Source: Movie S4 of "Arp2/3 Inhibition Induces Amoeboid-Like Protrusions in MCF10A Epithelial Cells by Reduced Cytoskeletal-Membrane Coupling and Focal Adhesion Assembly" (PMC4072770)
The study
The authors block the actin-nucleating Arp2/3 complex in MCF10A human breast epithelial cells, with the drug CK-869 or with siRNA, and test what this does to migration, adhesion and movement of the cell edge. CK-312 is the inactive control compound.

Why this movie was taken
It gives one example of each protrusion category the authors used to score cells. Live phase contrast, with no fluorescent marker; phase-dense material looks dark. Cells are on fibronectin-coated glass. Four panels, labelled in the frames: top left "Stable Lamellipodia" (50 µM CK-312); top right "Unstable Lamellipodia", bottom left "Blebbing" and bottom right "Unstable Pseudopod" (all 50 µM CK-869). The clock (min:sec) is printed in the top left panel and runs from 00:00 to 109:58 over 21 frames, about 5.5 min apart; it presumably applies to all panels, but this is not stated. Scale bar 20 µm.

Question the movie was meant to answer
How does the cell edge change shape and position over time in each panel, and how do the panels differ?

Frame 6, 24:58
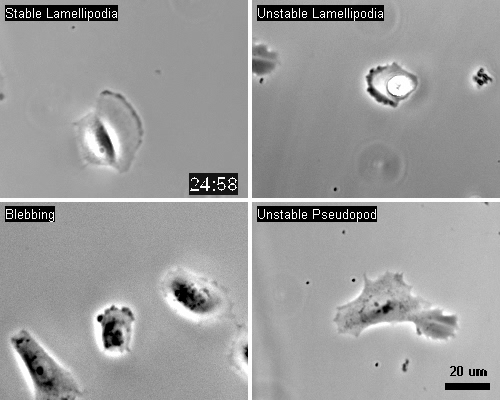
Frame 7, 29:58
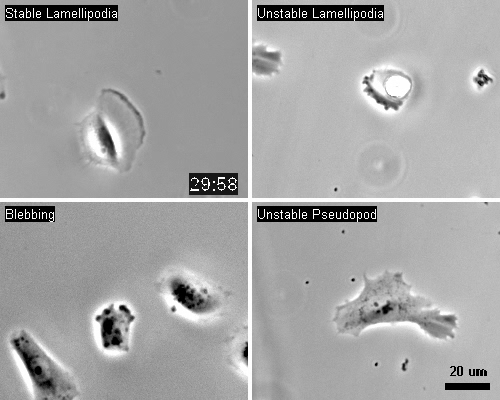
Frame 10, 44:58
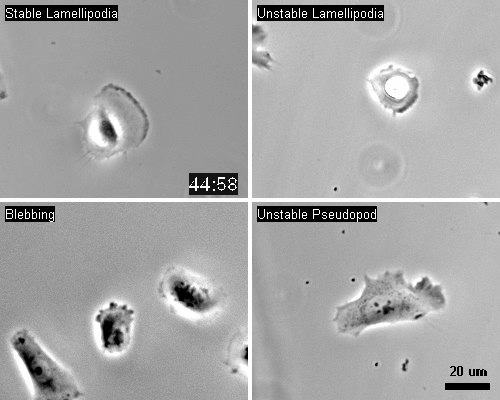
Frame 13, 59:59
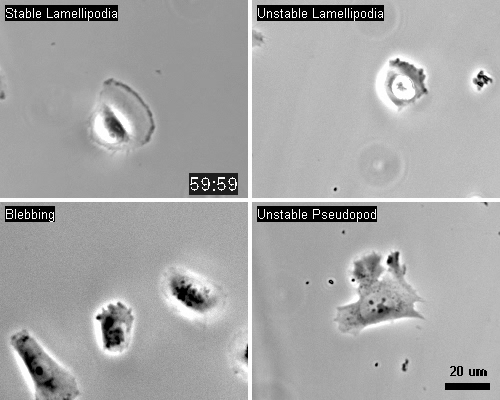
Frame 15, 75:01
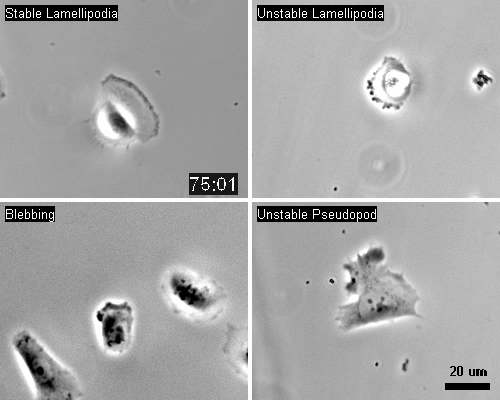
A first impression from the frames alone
The protrusive zone travels once around the whole perimeter, in about 50 min, and the cell body makes a small loop behind it. Seen: the dark, scalloped or beaded sector moves in order. In image orientation it is left at 24:58, lower left at 29:58, bottom at 35:00, lower right at 39:59-44:58, right to upper right at 49:59-59:59, upper left to left at 70:01, lower left at 75:01-80:03 and bottom again at 84:59-89:59. Bottom to bottom takes about 50 min, roughly 7 degrees per min, always counterclockwise. By eye, the bright body shifts right, up, left and then down on a path about 4-5 µm across, following the sector. After 84:59 the sector stays near the bottom. The notes described side swaps, a reversal at 75:01 and a rotation by 89:59, but not one ordered circuit. Established: protrusion waves that run sideways along cell edges are known and usually linked to Arp2/3-WAVE feedback. Inference: 'unstable' may mean a travelling state with local memory rather than random switching. Residual Arp2/3, formin actin or a travelling loss of adhesion or contractility could carry it. Caveat: the printed clock skips 65:00, so the step from upper right to upper left is interpolated.

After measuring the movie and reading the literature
Protrusion wave travels round a drug-treated cell
In one drug-treated breast cell the ruffling edge moves steadily sideways round more than half of the rim in about 40 minutes, which is the travelling-wave behaviour the authors themselves describe for this class of cell.

Two tests the claim needs could not be met. The gap at 60-70 min cannot be filled, so a full circuit is unproven, and no working measurement was made on a control population, so nothing here ties the behaviour to Arp2/3 inhibition.

What is seen, in 1 of 1 cell in this panel, is ordered sideways travel. Enlarged frames show the dark scalloped sector at the left at 20-25 min, bottom at 35, lower right at 45 and upper right at 55-60. Measured on the rim alone, the angle advances counterclockwise in 8 of 8 intervals under all six settings: 192-218 degrees in 40 min, about 5 degrees per minute. Shuffling rarely does this (p at most 0.002, window chosen after looking). Debris moves less than 1 micrometre.

The rest is weaker. At 70 min there are separate patches upper left and lower left, and at 75 min the sector is spread along left and bottom. Five settings wind past 430 degrees over frames 6-18, one to 101 degrees, and two cruder measures to 88 and 110 degrees. A wave passing over the top and a new site on the left both fit. At frame 3 a knob appears on the far side, and after 100 min the sector moves back clockwise, so 'always counterclockwise' is wrong. The outline centroid loops by about 7 x 5 micrometres, but it includes the sector, and the body itself could not be segmented; outline shifts mostly lie ahead of the sector, not behind it.

A full circuit repeats in 0 of 2 other movies opened. One rounded CK-869 cell in Movie S1 has a short clockwise run (frames 74-78), but its longer stretch is mixed in sign, and the circuit I read by eye was not carried by the numbers. One control-compound cell kept its sectors in place by eye for 75 min.

The paper already describes the phenomenon. It defines 'unstable lamellipodia' as a band that 'translocates as a wave along the cell perimeter', cites this movie, and outlines the movement in Fig. 6A. It scores the class in about a fifth of wild-type or control cells. Waves round the cell circumference, and a lamellipodium circling a whole Drosophila cell, were also on record. The first reader's 'travelling state with local memory' restates this fairly as description. The cause is untested: phase contrast at 5-min steps cannot separate residual Arp2/3, formins, adhesion or contractility. What remains unreported is the angular rate, and possibly the full turn, of one cell.

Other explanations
1. Random switching of the protrusion site. Against: 8 of 8 same-sign steps in frames 5-13, shuffle p at most 0.002, post hoc. For: far-side knob at frame 3, split patches at frame 14, reversal after frame 19; mixed steps in the S1 cell. About 0.05 for frames 5-13; about 0.4 as contributor to frames 13-16.
2. A rotor of fixed handedness. Against: clockwise return in frames 19-21; clockwise run in the S1 cell. About 0.03.
3. Stage drift or rigid turning of the cell. Against: still debris, a rim whose beads form and vanish. About 0.03.
4. Blebs appearing in sequence round the rim instead of lamellipodium. For: rounded phase-dense beads. Against: a broad flat band in frames 10-13. Not decidable at 5 min per frame, since the paper gives bleb-like lifetimes below 2 min. About 0.3 as a partial component.

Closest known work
Nearest: PMC4072770 (source, opened): same movie, same phenotype, called a travelling wave. Left as new: only the angular rate and the extent in one cell.
Nearest elsewhere: PMC3914813 (opened), Formation of Transient Lamellipodia: cites lateral waves round the circumference of many spreading cells (Dobereiner 2006, not opened) and a lamellipodium circling a round Drosophila cell after PAK3 depletion (Asano 2009, PMC2714956, not in the open collection), and expects an excitable edge to give a wave circling the periphery. Same: circling protrusion. Differs: no CK-869 or MCF10A.
Allard and Mogilner review, PMC3542403: tried, not available.
PMC3305346 and PMC6413885: openings of abstracts only; shape or cortical waves in other settings.

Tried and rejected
All-dark-pixel angle: biased by cytoplasm and shadow; net angle no better than shuffled. Replaced by rim-only, after seeing the first result. Body track: failed. Generic tracker on seven cells: failed its positive control. S1 cell: by eye I read a counterclockwise run in frames 48-52 and a clockwise circuit in 65-77. The numbers did not carry either: frames 48-52 steps at threshold 12 are 46, -177, -15, 12; frames 66-77 are mixed, net -21 deg. Only frames 74-78 are consistent (-82, -131, -168, 164, 138 deg; net -140 deg), also picked after the fact. Fixed handedness rejected.
Tests not run: full-rate frames through 60-75 min, an independent body track, a measured control population, molecular markers.

